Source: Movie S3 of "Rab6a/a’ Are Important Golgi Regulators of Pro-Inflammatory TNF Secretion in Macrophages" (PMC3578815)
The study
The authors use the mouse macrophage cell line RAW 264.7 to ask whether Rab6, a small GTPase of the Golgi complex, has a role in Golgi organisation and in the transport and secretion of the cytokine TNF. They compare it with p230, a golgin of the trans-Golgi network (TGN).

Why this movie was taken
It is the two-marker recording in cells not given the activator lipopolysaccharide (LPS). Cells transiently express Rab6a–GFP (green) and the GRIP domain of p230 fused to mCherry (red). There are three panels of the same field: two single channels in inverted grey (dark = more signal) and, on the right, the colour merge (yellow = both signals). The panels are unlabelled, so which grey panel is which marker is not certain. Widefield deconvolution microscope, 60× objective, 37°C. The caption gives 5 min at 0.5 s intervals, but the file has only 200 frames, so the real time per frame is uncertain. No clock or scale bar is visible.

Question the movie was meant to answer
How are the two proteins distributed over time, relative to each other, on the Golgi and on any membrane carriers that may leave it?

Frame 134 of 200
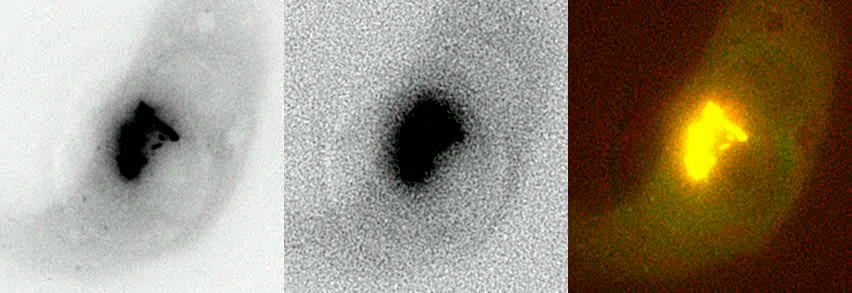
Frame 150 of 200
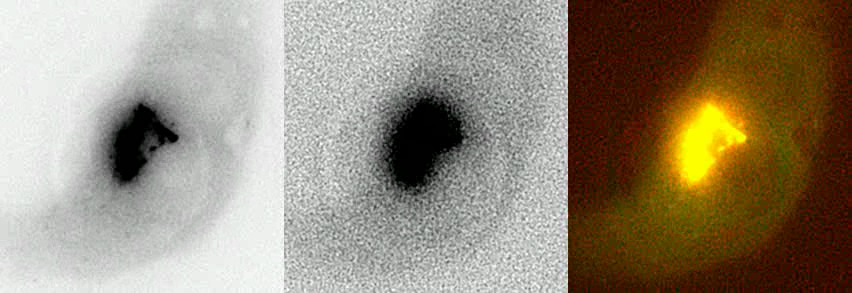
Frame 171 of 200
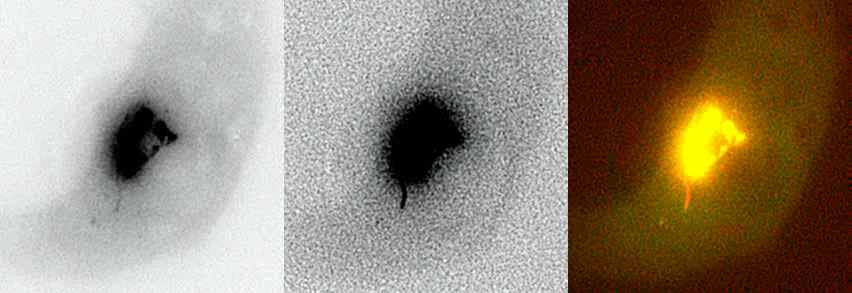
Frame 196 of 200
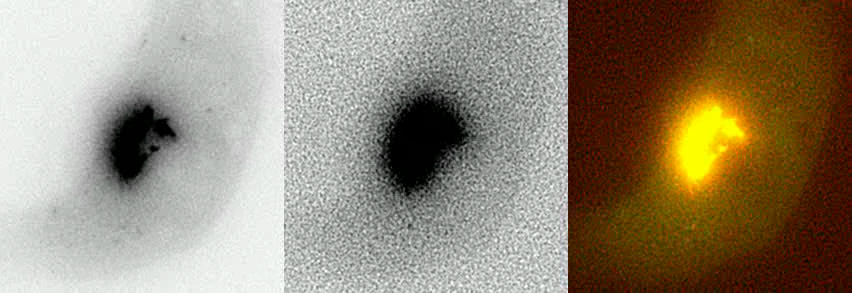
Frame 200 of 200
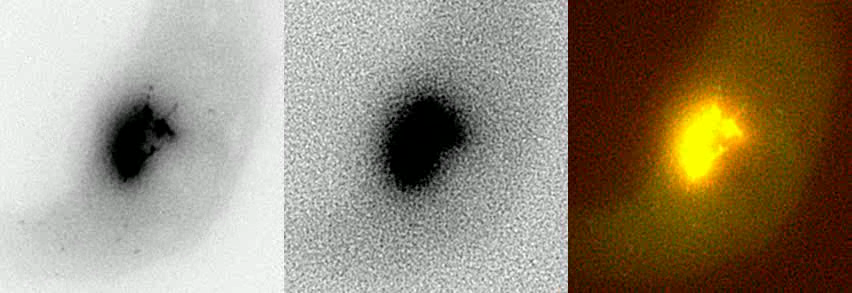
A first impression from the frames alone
Rab6a membrane leads the basal tubule, p230 enters later, and the Rab6a front comes off just beyond the p230 limit. Seen: Rab6a draws out a thin thread with a dense end at frame 160, before clear p230. p230 then fills the shaft from 161 to 163. The Rab6a-rich front is free by 164-165, while the p230-marked shaft stays attached. The close-up at 165 shows a p230-rich shaft meeting the Golgi. Inference: the tubule is not uniform TGN membrane. Scission may occur at a boundary between a Rab6a front and an Arl1/p230 shaft, which would itself sort the two proteins into different carriers. Known: the GRIP domain binds Arl1-GTP, and Rab6 can recruit motors and has been linked to fission machinery in other cells. Alternatives: sequential channel capture, or weak distal p230 lost in noise.

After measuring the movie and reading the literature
Golgi tubule sheds a Rab6-rich, p230-poor tip
In one resting mouse macrophage, three Golgi tubules were led by Rab6 with the golgin p230 following a frame or two later and stopping short of the end; one of them then lost its Rab6-rich, p230-poor tip, but another broke at its base and took its p230 along, and three tubules in an activated cell did not show the Rab6 lead.

The tests that would show that the p230 boundary guides scission come out against it or cannot be run. Of two breaks that can be followed in this cell, one lies beyond the p230 limit and one at the Golgi base. In the LPS movie, 0 of 3 tubules have Rab6 beyond p230. Simultaneous imaging, and Arl1 or myosin II perturbation, do not exist in these data.

The event itself is real. At frame 160 a thin Rab6a thread is out while p230 in the shaft is within noise. Over the next two frames p230 at a fixed point rises from 1 to 64 grey units, with Rab6 almost flat. The p230 end stops near y=208; the Rab6 bulb moves on, separates at 164-165 and travels away. The panels are aligned, and p230 trails even the previous frame's Rab6 end, so capture delay of up to one frame is not enough. The free tip has at least ~15-fold less p230 per Rab6 than the shaft, but its p230 is above shifted controls (13.7 against 0.3 +/- 3.0), so it is p230-poor rather than p230-free; bleed-through may add to this.

The order and layout recur in 3 of 3 p230 tubules measured in this one cell, at frames 4-7, 54-64 and 160-164. The release does not. The upper tubule breaks at its base and carries a bright p230 segment off, which splits into dots. The early tubule's fate is unclear. A p230-bright, Rab6-weak dot near the basal stump at 189-195 suggests p230 membrane can leave there too. Even in the best case the break is 4-6 pixels beyond the p230 limit and leaves a Rab6-only cap.

The source paper already states the layout, for LPS cells, and links distal Rab6 to a mechanical role in exit. Its Figure 7B shows the upper tubule. It does not give the order of arrival, this event or the break position. RAB6 fission hotspots (PMC5665954) and Rab6-only versus ARF1/Rab6 carriers (PMC11567898) are also known.

What is left is modest: a timed order, Rab6 before p230, in three tubules of one resting cell, and one release of a p230-poor tip. What sets the lag, and whether the boundary sets the cut, is untested. The next step is two-camera imaging of many tubules with full-length p230, scoring break position against the p230 limit.

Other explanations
1. Sequential channel capture. Against: p230 trails the previous frame's Rab6 end; in the upper tubule the offset persists with the tip nearly still. ~0.05.
2. Weak distal p230 lost in noise. Partly true: a weak signal (13.7, control SD ~3) is recovered on the free tip, perhaps partly bleed-through; but at the shaft ratio the tip would be near saturation. ~0.05 that it removes the sorting.
3. A separate Rab6 carrier running along a p230 tubule. Against: at 160 a thread joins bulb and Golgi, and bulb and shaft stay in line at 161-163. Widefield cannot exclude it. ~0.15.
4. No scission, only a neck below detection. Against: gap at 164-165, then independent movement for 7 frames. ~0.1.
5. Overexpressed GRIP fragment binds slowly or stabilises the shaft. Not excluded; no full-length p230 live data here. ~0.3 as a contributor.
6. Peculiar to this one cell. Not excluded: all Rab6-led tubules are from one cell and the S4 cell disagrees (0 of 3), though its Rab6 contrast is poor and it had LPS.

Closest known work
Nearest: PMC3578815 (source; text passages and figures opened). Same: Rab6 distal and p230 proximal on tubules, Rab6-only, p230-only and mixed carriers, T27N reduces p230 tubules and their fission. Left as new: the timed order (Rab6 first) and one release of a p230-poor tip beyond the p230 limit, in resting cells.
PMC5665954 (opened by passages): RAB6 fission hotspots on HeLa Golgi, myosin II/KIF20A, GCC185 on common dots; no p230 limit on a tubule in the passages read.
PMC11567898 (opened by passages): about half of Golgi-derived compartments ARF1+Rab6, half Rab6-only; clathrin at >90% of ARF1-compartment fission sites. Same kind of carrier diversity; ARF1, not Arl1/p230, and no order along one tubule in the passages read.
PMC4366199 (Arl1/arfaptin-1): search abstract only, not opened.
Searches cover open titles and abstracts only; closed papers, including the earlier p230/TNF tubule papers cited by the source, were not checked.

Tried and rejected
Channel offset and repeated frames at 150-199: excluded. Single-frame p230 on the free tip looked like noise; averaged with time- and position-shift controls it is weak but real, which weakens 'Rab6-only'. Row-maximum profiles are biased upward by noise, so values under ~4 SD were not used. Automatic p230 object scan over all frames: dominated by the Golgi edge and noise, rejected as a count. The Rab6 dot at frames 10-12 after the early tubule (p230 9.5 and 22.6 at 11-12, single frames) cannot be tied to that tubule because frames 8-9 show no link, so not scored as a release. S4 has focus and display changes and compression. Not possible here: simultaneous two-camera imaging, swapped fluorophores, raw unsaturated data, Arl1 or myosin II perturbation.

